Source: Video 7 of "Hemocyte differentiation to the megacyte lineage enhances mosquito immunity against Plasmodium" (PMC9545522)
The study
The authors silence Cactus, a negative regulator of Toll signaling, by injecting double-stranded RNA (dsCactus) into adult female Anopheles gambiae, then examine the circulating hemocytes and the response to bacteria and Plasmodium. Controls elsewhere in the paper receive dsLacZ.

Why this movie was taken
It is part of the live imaging of hemocyte behaviour outside the body. Hemocytes were perfused from dsCactus females 4 days after dsRNA injection and placed on a glass-bottom slide; the methods give 30 min of settling before confocal imaging. Green: plasma membrane (CellMask). Red: Vybrant CM-DiI, a lipophilic dye injected into the living mosquito that accumulates on intracellular vesicles; the caption calls it microvesicles. Blue: nuclei (Hoechst). Single panel, no control alongside. Scale bar 20 µm. The methods state a z-stack every 5 min for 2 h; the printed clock runs from 0:00:00 to 0:00:23, which does not fit and may simply count time points, so real timing is uncertain.

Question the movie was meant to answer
How do the shape and behaviour of hemocytes from Cactus-silenced females change over time on glass?

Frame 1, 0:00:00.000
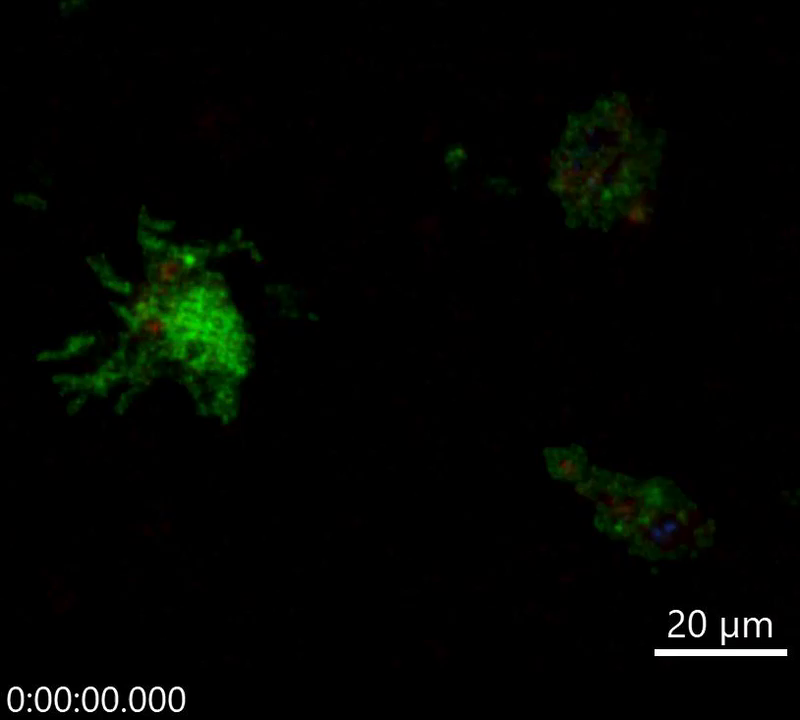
Mosquito hemocytes patrol the hemolymph or sit on tissues as immune cells: granulocytes adhere, spread and engulf, while oenocytoids and small prohemocytes normally spread little. Cactus holds the NF-κB factor Rel1 in the cytoplasm, so silencing it leaves Toll signaling switched on without infection. The experiment asks how hemocytes from such females behave on glass, a foreign surface that itself provokes adhesion and actin-driven spreading.

After settling, the three main cells are already attached and differ in shape, so the spreading seen here began before filming. One has a body about 20 µm across and sends out branched, finger-like protrusions, mostly from one side, as CellMask shows; this strong adhesion suggests a granulocyte. A second is roundish with a ragged edge and no long extensions, and a third is elongated, with a lobe joined by a narrow neck. CM-DiI marks a few vesicle clusters in each, in the branched cell near the protrusive side. Hoechst is clear only in the elongated cell; the branched cell's nucleus probably lies outside this optical plane or is masked by its strong membrane signal. Detached membrane patches may be protrusion tips or shed fragments. Without a dsLacZ cell alongside, none of this can yet be attributed to Toll.

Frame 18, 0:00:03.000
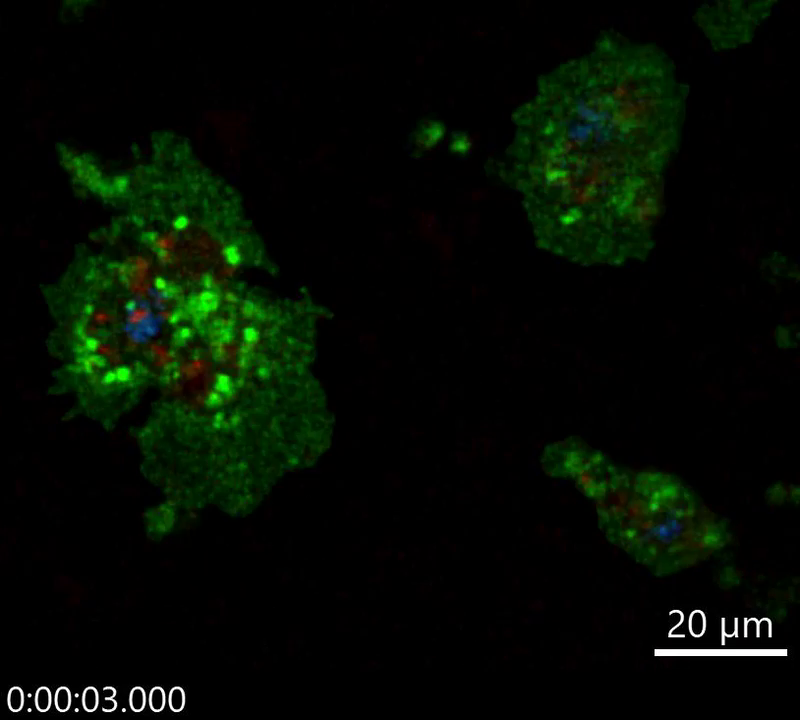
The hemocytes move from probing the glass to spreading on it. The branched cell first puts out short fingers around more of its edge. The gaps between its original fingers then fill in, and by clock 2 a rounded sheet bulges from the side that had few fingers. By clock 3 that sheet and a second one on the opposite flank have widened, the footprint has more than tripled to about 1,600 µm², and the cell spans just over 60 µm. In other spreading cells, such sheets come from branched-actin growth at the margin, with surface folds and vesicles supplying membrane; that is probable here.

The branched cell's nucleus comes into view as it flattens. However, Hoechst also strengthens in the roundish cell, and CellMask brightens in all three cells, so gradual dye uptake probably contributes too. The dense CellMask signal resolves into bright spots, possibly endocytosed membrane, which stay central with the CM-DiI vesicles while the sheets remain nearly vesicle-free.

The roundish cell roughly triples its area with a more even margin, so it too is probably a granulocyte. The elongated cell also spreads, but gains only about two-thirds or a little more and stays below 300 µm², so spreading varies between cells. Brighter staining may inflate all three gains, but the large cell's new sheets show real growth.

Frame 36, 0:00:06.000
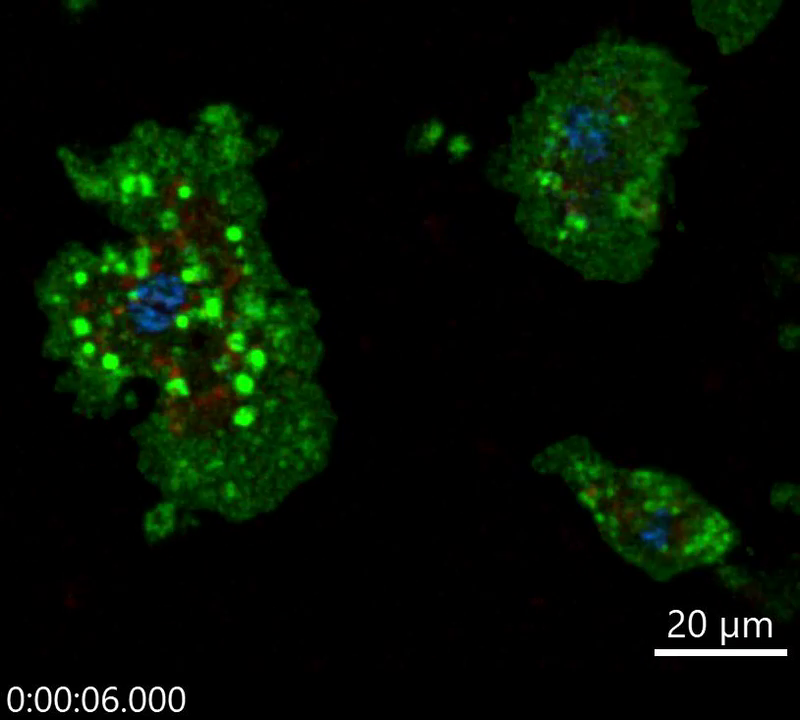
Spreading slows, and the largest granulocyte now mostly rearranges its interior. Its footprint grows by less than a tenth and its broad lower sheet hardly advances. At the opposite end a ragged, membrane-rich protrusion appears by clock 4, and the notch between the two sheets fills by clock 6, joining them along one flank. The bay on the nuclear side persists, so the margin is still regulated locally. The fine spikes around the nuclear lobe give way to a blunter edge.

CellMask-bright spots change from irregular clumps to larger, rounder bodies around the nucleus and at the sheet bases, and they do not become fewer. Endosomes filling with labelled membrane would produce this; some may also fuse, but no single fusion can be followed. The CM-DiI pools break up into scattered speckles that remain largely separate from these bodies, suggesting distinct compartments. The nucleus shows a larger, clearer profile. The other two nuclei enlarge and brighten over the same interval, so continuing Hoechst uptake explains this at least as well as further flattening.

The roundish cell extends slightly at one end and grows short spikes. The elongated cell's neck broadens into a taper, so it too is still spreading, only weakly.

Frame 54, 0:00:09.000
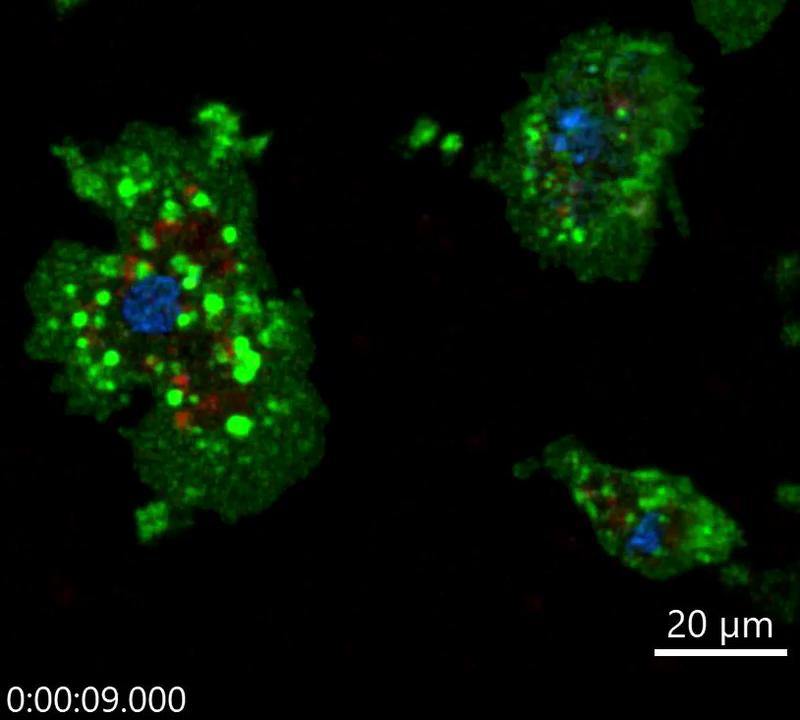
The large granulocyte has nearly finished spreading and is now consolidating internal membrane. Along the flank opposite the nucleus, three separate CellMask bodies draw together from clock 7 and form one lobed cluster by clock 9. This is the most direct support so far for endosomes gathering and fusing, although the lobes remain distinguishable, so docking without complete fusion is possible. Microtubule motors probably bring them together. CM-DiI gathers into brighter spots between these bodies, still mostly separate from them.

At the margin, growth and withdrawal coexist: the nuclear lobe advances slightly and the bay narrows, while the ragged protrusion at the far end thins at its base into a bright, irregular clump beyond a smoother sheet. The nucleus fills in and loses its dark cleft without widening much. Hoechst keeps strengthening in all three cells, so continued dye uptake probably explains this.

The roundish granulocyte extends a thin side process. The elongated cell's tip shrinks to a small bead on a fine strand, suggesting retraction from a persistent adhesion, so its weak spreading is partly reversing.

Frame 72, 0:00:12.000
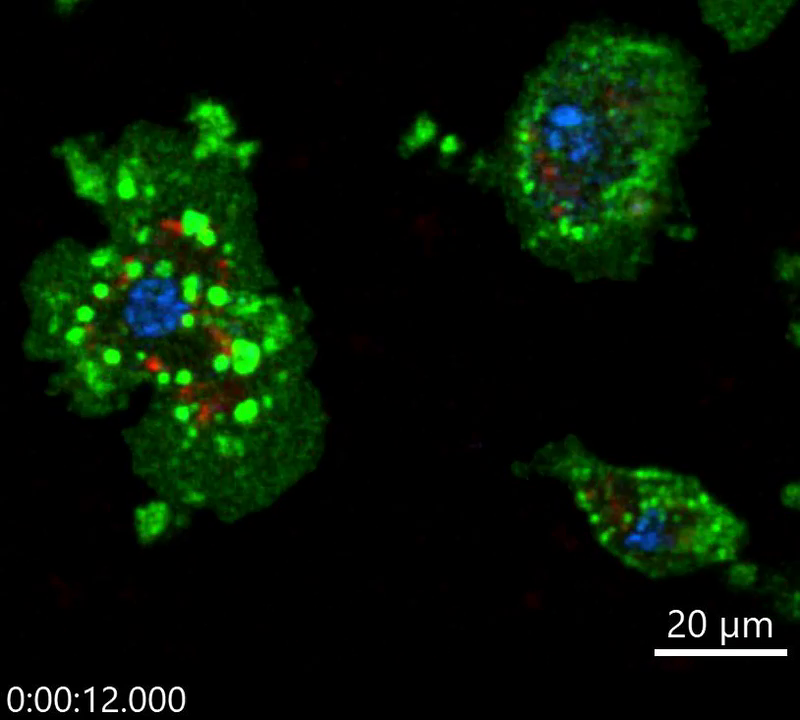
The large granulocyte holds its footprint while its internal membrane keeps coalescing. The lobed CellMask cluster opposite the nucleus compacts into one rounder body about 4-5 µm across. That favours fusion over the docking raised earlier, although faint internal boundaries remain. The process also repeats: in the narrower half beyond the nucleus, three separate bodies move together through clock 11, and by clock 12 two have become one irregular mass with the third touching it. Gathering in two places suggests directed transport, probably along microtubules, more than chance contact. CM-DiI condenses into short streaks and spots beside these bodies without visibly filling them, so the two compartments still look distinct.

The roundish granulocyte's thin side process shrinks to a small bead near its margin, consistent with retraction that leaves an adherent remnant. The elongated cell's tip strand broadens at clock 11, then fades, so its retraction is not steady as I suggested. The stable outlines suggest that protrusion and withdrawal are now nearly balanced.

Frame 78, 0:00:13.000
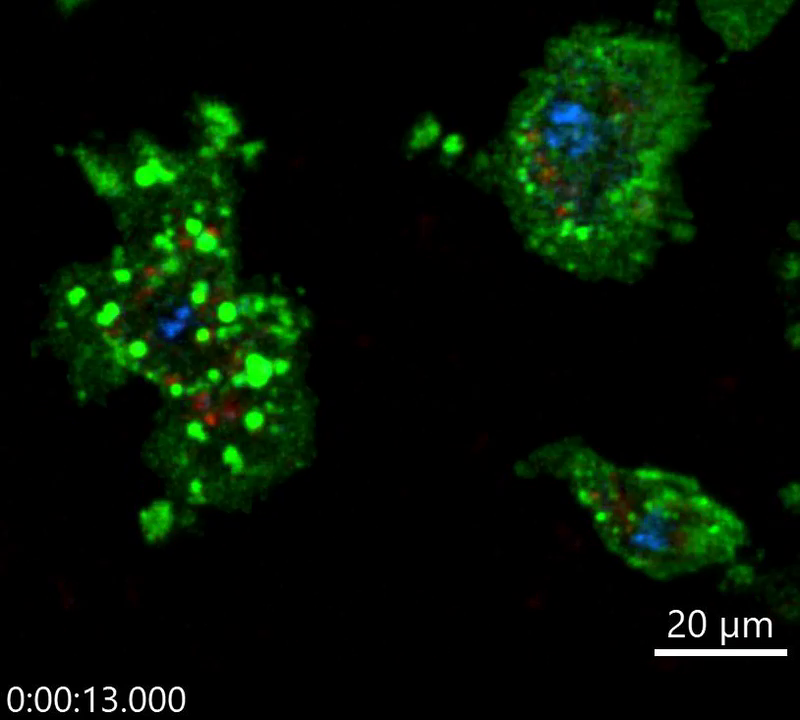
The balance I described at clock 12 breaks in the large granulocyte within one time point. Its footprint shrinks by about a sixth: the lower sheet and nuclear lobe pull in by roughly 2 µm, the half beyond the nucleus narrows, and the flank notch filled by clock 6 reopens. Small CellMask spots left outside the nuclear lobe look like retraction remnants. Actomyosin contraction with loss of adhesions is the probable cause.

The nucleus collapses at the same moment, from a disc about 10 µm wide to a patchy profile with about a third of its area. Its chromatin does not brighten as condensed chromatin might, so contraction could have lifted it partly out of the optical plane; sudden cell injury with nuclear shrinkage is just as possible. The other two cells keep their nuclei and outlines, which argues against a focus shift of the whole field.

CellMask bodies now reach into the formerly sparse lower sheet, while CM-DiI dims by about a third and scatters, so the interior has been disturbed as well as the margin. The two bodies that seemed merged beyond the nucleus now appear as separate round ones, so that fusion was probably only docking.

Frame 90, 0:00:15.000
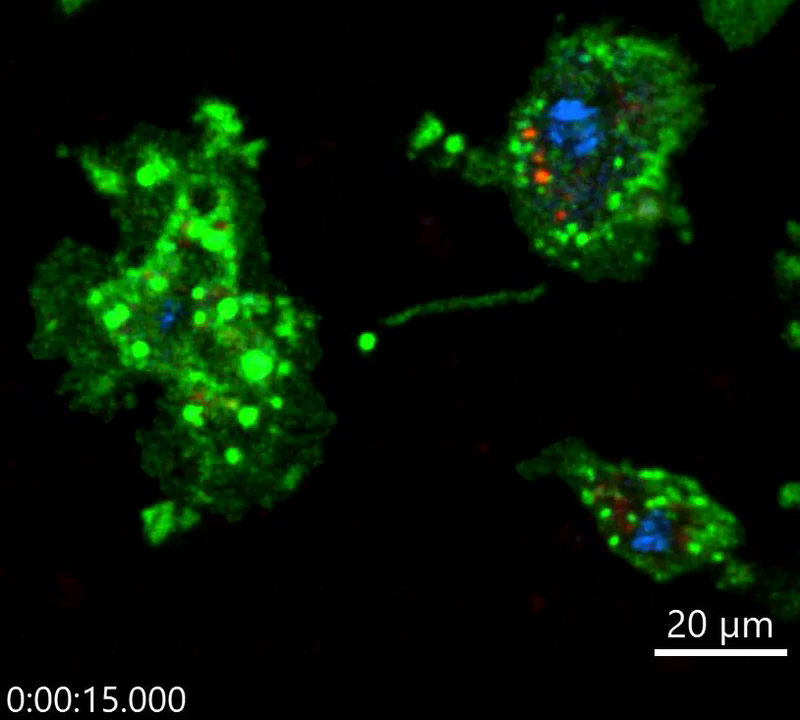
The large granulocyte regains most of its footprint, but its interior does not return to the earlier state. By clock 14 thin sheets again surround its nuclear lobe, lower sheet and the half beyond the nucleus, so the retraction at clock 13 is largely reversed, by renewed protrusion or by a change of height. CellMask meanwhile spreads inward: bright ridges link the round bodies, border a dark, round space about 3-4 µm across, and join into a network by clock 15. CM-DiI stays dim and increasingly coincides with CellMask, although the two were mostly separate through clock 12. A plasma membrane that has begun to leak, letting CellMask reach internal membranes, would explain this; extensive membrane folding is the alternative.

The nucleus nearly vanishes at clock 14 and returns only as a small, faint patch at clock 15. The biggest CellMask body also disappears and returns, about 5 µm wide, so this cell's height in the optical plane is shifting too. Its neighbours change little in outline, which still points to a change in this one cell.

The roundish granulocyte keeps its footprint while CM-DiI brightens abruptly into a few spots beside the nucleus and CellMask puncta become more distinct, suggesting vesicle gathering.

A CellMask-positive bead pair appears between the granulocytes at clock 14. At clock 15 a bead lies about 20 µm away beside a strand about 24 µm long. Neither visibly joins a cell, so drifting membrane, or its motion trace, is likelier than a cell-to-cell tether.

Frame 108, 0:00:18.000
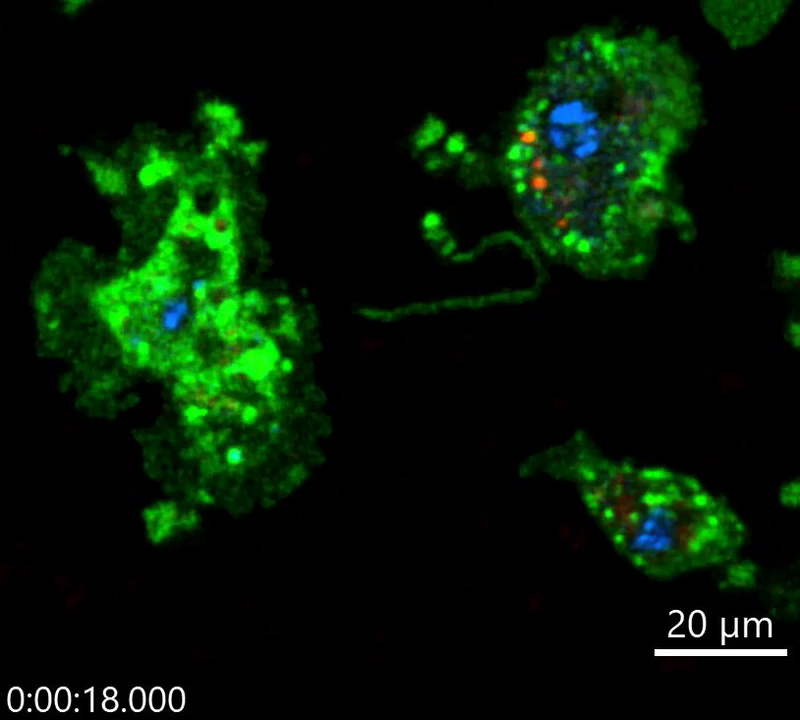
The large granulocyte now looks more like a cell that is dying in place than one rearranging its membranes. It holds its footprint while its round CellMask bodies lose definition within a bright central network, which covers about twice the interior that such signal did at clock 12. CM-DiI remains dim and no longer forms a clearly separate compartment. Its nucleus is sharper and brighter again but stays at about a third of its clock 12 area, and faint Hoechst spots appear elsewhere at clock 18. A leaking plasma membrane with condensing chromatin would produce all of these; a lasting change in this cell's height could explain the small nuclear profile, but less easily the network and the spots. In isolated fly plasmatocytes, about half were no longer viable 2 h after collection although their shapes were kept [PMC8699444], so a steady outline does not show that this cell is alive. The dark space beyond the nucleus persists and may be a vacuole.

The filament between the granulocytes is a lasting, flexible structure, so my motion-trace explanation was wrong. It reaches almost to the large granulocyte's margin at clock 16, then pulls back. At clock 17 the bead pair seen at clock 14 is back at the same spot, so it was probably held there, out of the optical plane. The filament bends around the roundish granulocyte's edge toward it, and by clock 18 roughly 45 µm is visible. A membrane tube or a foreign filament settling into the plane would fit; no fusion with either cell is visible.

The other two cells barely change shape.

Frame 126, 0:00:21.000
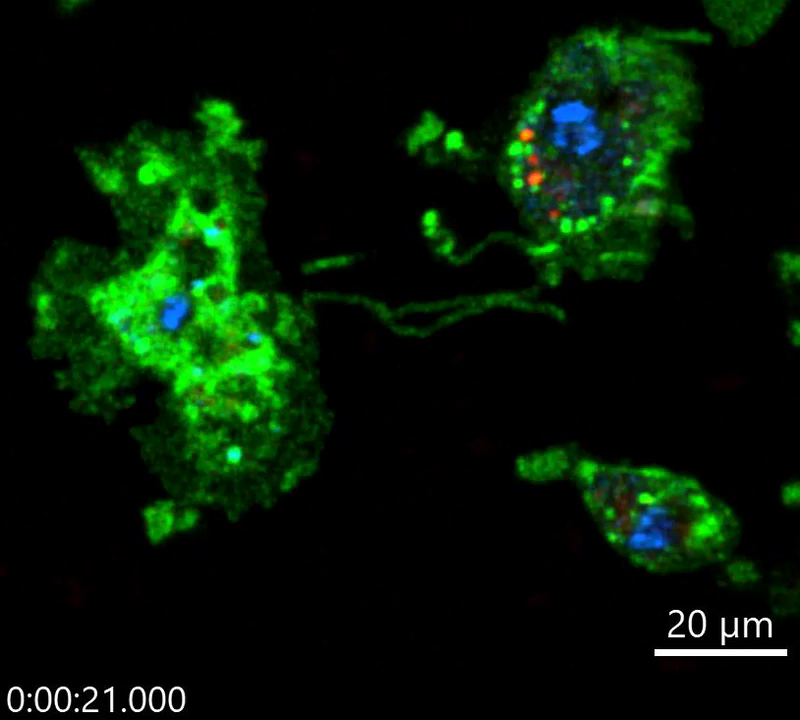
The filaments between the granulocytes multiply too suddenly to be simple growth. At clock 19 a second strand tens of micrometres long loops alongside the first, having been invisible one time point earlier; material settling or swinging into the optical plane explains that better than elongation. A rod about 7-8 µm long touches the new strand's end at clock 19 and lies apart from it by clock 20. By clock 21 the filament's end reaches the large granulocyte's margin, and similar straight rods lie along the roundish granulocyte's edge. The even width, about 1.4 µm as imaged, and the separate rods would suit chain-forming bacteria or another contaminant carried in during perfusion. The absence of a clear Hoechst signal argues against that, though live bacteria can stain poorly, and membrane tubes shed or drawn out from hemocytes remain possible. No engulfment is visible.

The large granulocyte holds its footprint, but its biggest CellMask body flattens into the network. More Hoechst spots appear, most of them on CellMask bodies, while the nucleus stays bright and less than half its clock 12 area. Chromatin breaking up in a dying cell would link the two changes. Dye trapped in vesicles or ingested DNA could also make the spots, but would not explain why the nucleus stays shrunken.

The elongated cell's thin, forked end rounds into a blunt lobe, probably local retraction.

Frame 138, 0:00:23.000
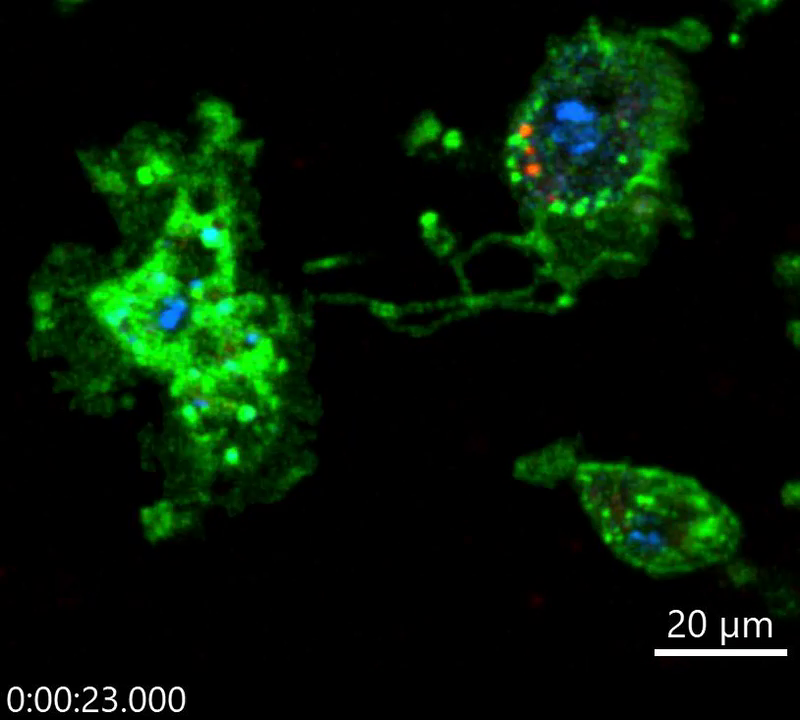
The filaments between the granulocytes become a branched network joined to the roundish granulocyte's edge. At clock 22 strands meet the near margin of that cell, whose thin lower sheet is drawn into points where they attach; by clock 23 a new link connects the upper filament to the main strands, with CellMask-bright nodes at several junctions. A straight rod on the cell's far edge also becomes a bulb-ended stalk, more like deformable membrane than a walled bacterium, and the free rod near the large granulocyte has not lengthened since clock 20. Thin membrane tubes zipping together are now more likely than bacterial chains, though a granulocyte pulling on foreign filaments would look similar and cytoplasmic continuity is untested.

The large granulocyte's lower sheet thins and withdraws about 2 µm along one flank. Hoechst spots increase to more than a dozen, mostly overlapping CellMask bodies, and the bright nucleus remains little more than half its clock 12 area. This lasting state fits cell death with chromatin fragments better than continued membrane remodelling, although dye-containing vesicles are not excluded. The elongated cell's nuclear profile narrows beneath CellMask streaks with its outline intact, probably from a height shift.

Overall, these dsCactus cells spread early and to different degrees, and at least one then probably lost viability; without dsLacZ cells, Toll's contribution remains unresolved.

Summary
Mosquito granulocytes treat glass as a foreign surface: they adhere, push out actin-driven margins and reorganise membrane inside. Contact began before filming. From clock 0 to 3, the largest dsCactus cell filled the gaps between its branched fingers with broad sheets, more than tripling its footprint to about 1,600 µm² and spanning just over 60 µm, while the roundish granulocyte roughly tripled its area. The elongated cell spread less, reaching about 330 µm². CellMask and Hoechst brightened over the first half of the movie, so dye uptake may exaggerate the early gains.

From clock 6 to 12, spreading slowed and CellMask bodies, probably endosomes, gathered in the large cell, mostly separate from CM-DiI vesicles. At clock 13 this cell changed abruptly. Its footprint shrank by about a sixth and largely recovered, but its nuclear profile fell to a third and never regained its size, CM-DiI dimmed, and by clock 15 CellMask was filling the interior as a network. Hoechst spots then spread through it from clock 18. The other two cells showed no such change. Filaments appeared between the granulocytes from clock 15 and joined into a branched network at the roundish cell's edge by 23.

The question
The movie answers the question partly. These Cactus-silenced hemocytes adhere firmly, and the two granulocytes change from branched or ragged forms to broad, flattened ones between clocks 0 and 6. The large cell then holds its outline while the roundish one gains about another tenth by clock 12. None visibly crawls across the glass. The movie holds 24 distinct images, which matches the stated 5 min interval over about 2 h, so the main spreading probably took 20-30 min. In companion movies whose dsRNA treatment is not stated, a megacyte doubled to about 900 µm², mostly within 30 min, whereas a regular granulocyte stayed near 115 µm². Both granulocytes here therefore reach or exceed megacyte size, although no marker identifies them. Cactus silencing is reported to raise the proportion of megacytes greatly [PMC13754951], which fits. Spreading differs greatly between cells, so silencing does not impose one shape. Three cells and no dsLacZ control on glass leave Toll dependence unresolved.

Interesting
1. The large granulocyte probably dies in place from clock 13. Lasting nuclear shrinkage, loss of separation between CM-DiI and CellMask, and the internal network fit a leaking membrane with chromatin condensation. A height shift explains the dimming at clock 14 but not the whole sequence. Confidence is moderate; isolated fly plasmatocytes also lose viability within about 2 h while keeping their shapes [PMC8699444]. Test with a dead-cell dye, a caspase reporter and full z-stacks.

2. Hoechst spots beside that nucleus increase from clock 18 to more than a dozen by 23, mostly on CellMask bodies. They could be chromatin fragments, dye trapped in acidic vesicles, ingested DNA or mitochondrial DNA. The spots are clear, but their identity is not; test with a histone marker, LysoTracker, a mitochondrial marker and DNase-treated fixed cells stained for DNA.

3. The filaments between the granulocytes appear suddenly, bend and join, and the roundish cell's sheet is drawn into points where they attach. Membrane tubes are my leading guess, with bacteria or foreign fibres possible; confidence is low. Test with actin labelling, bacterial 16S probes and electron microscopy, then photobleaching to check continuity. Comparing dsLacZ cells would show whether Cactus silencing affects any of these.

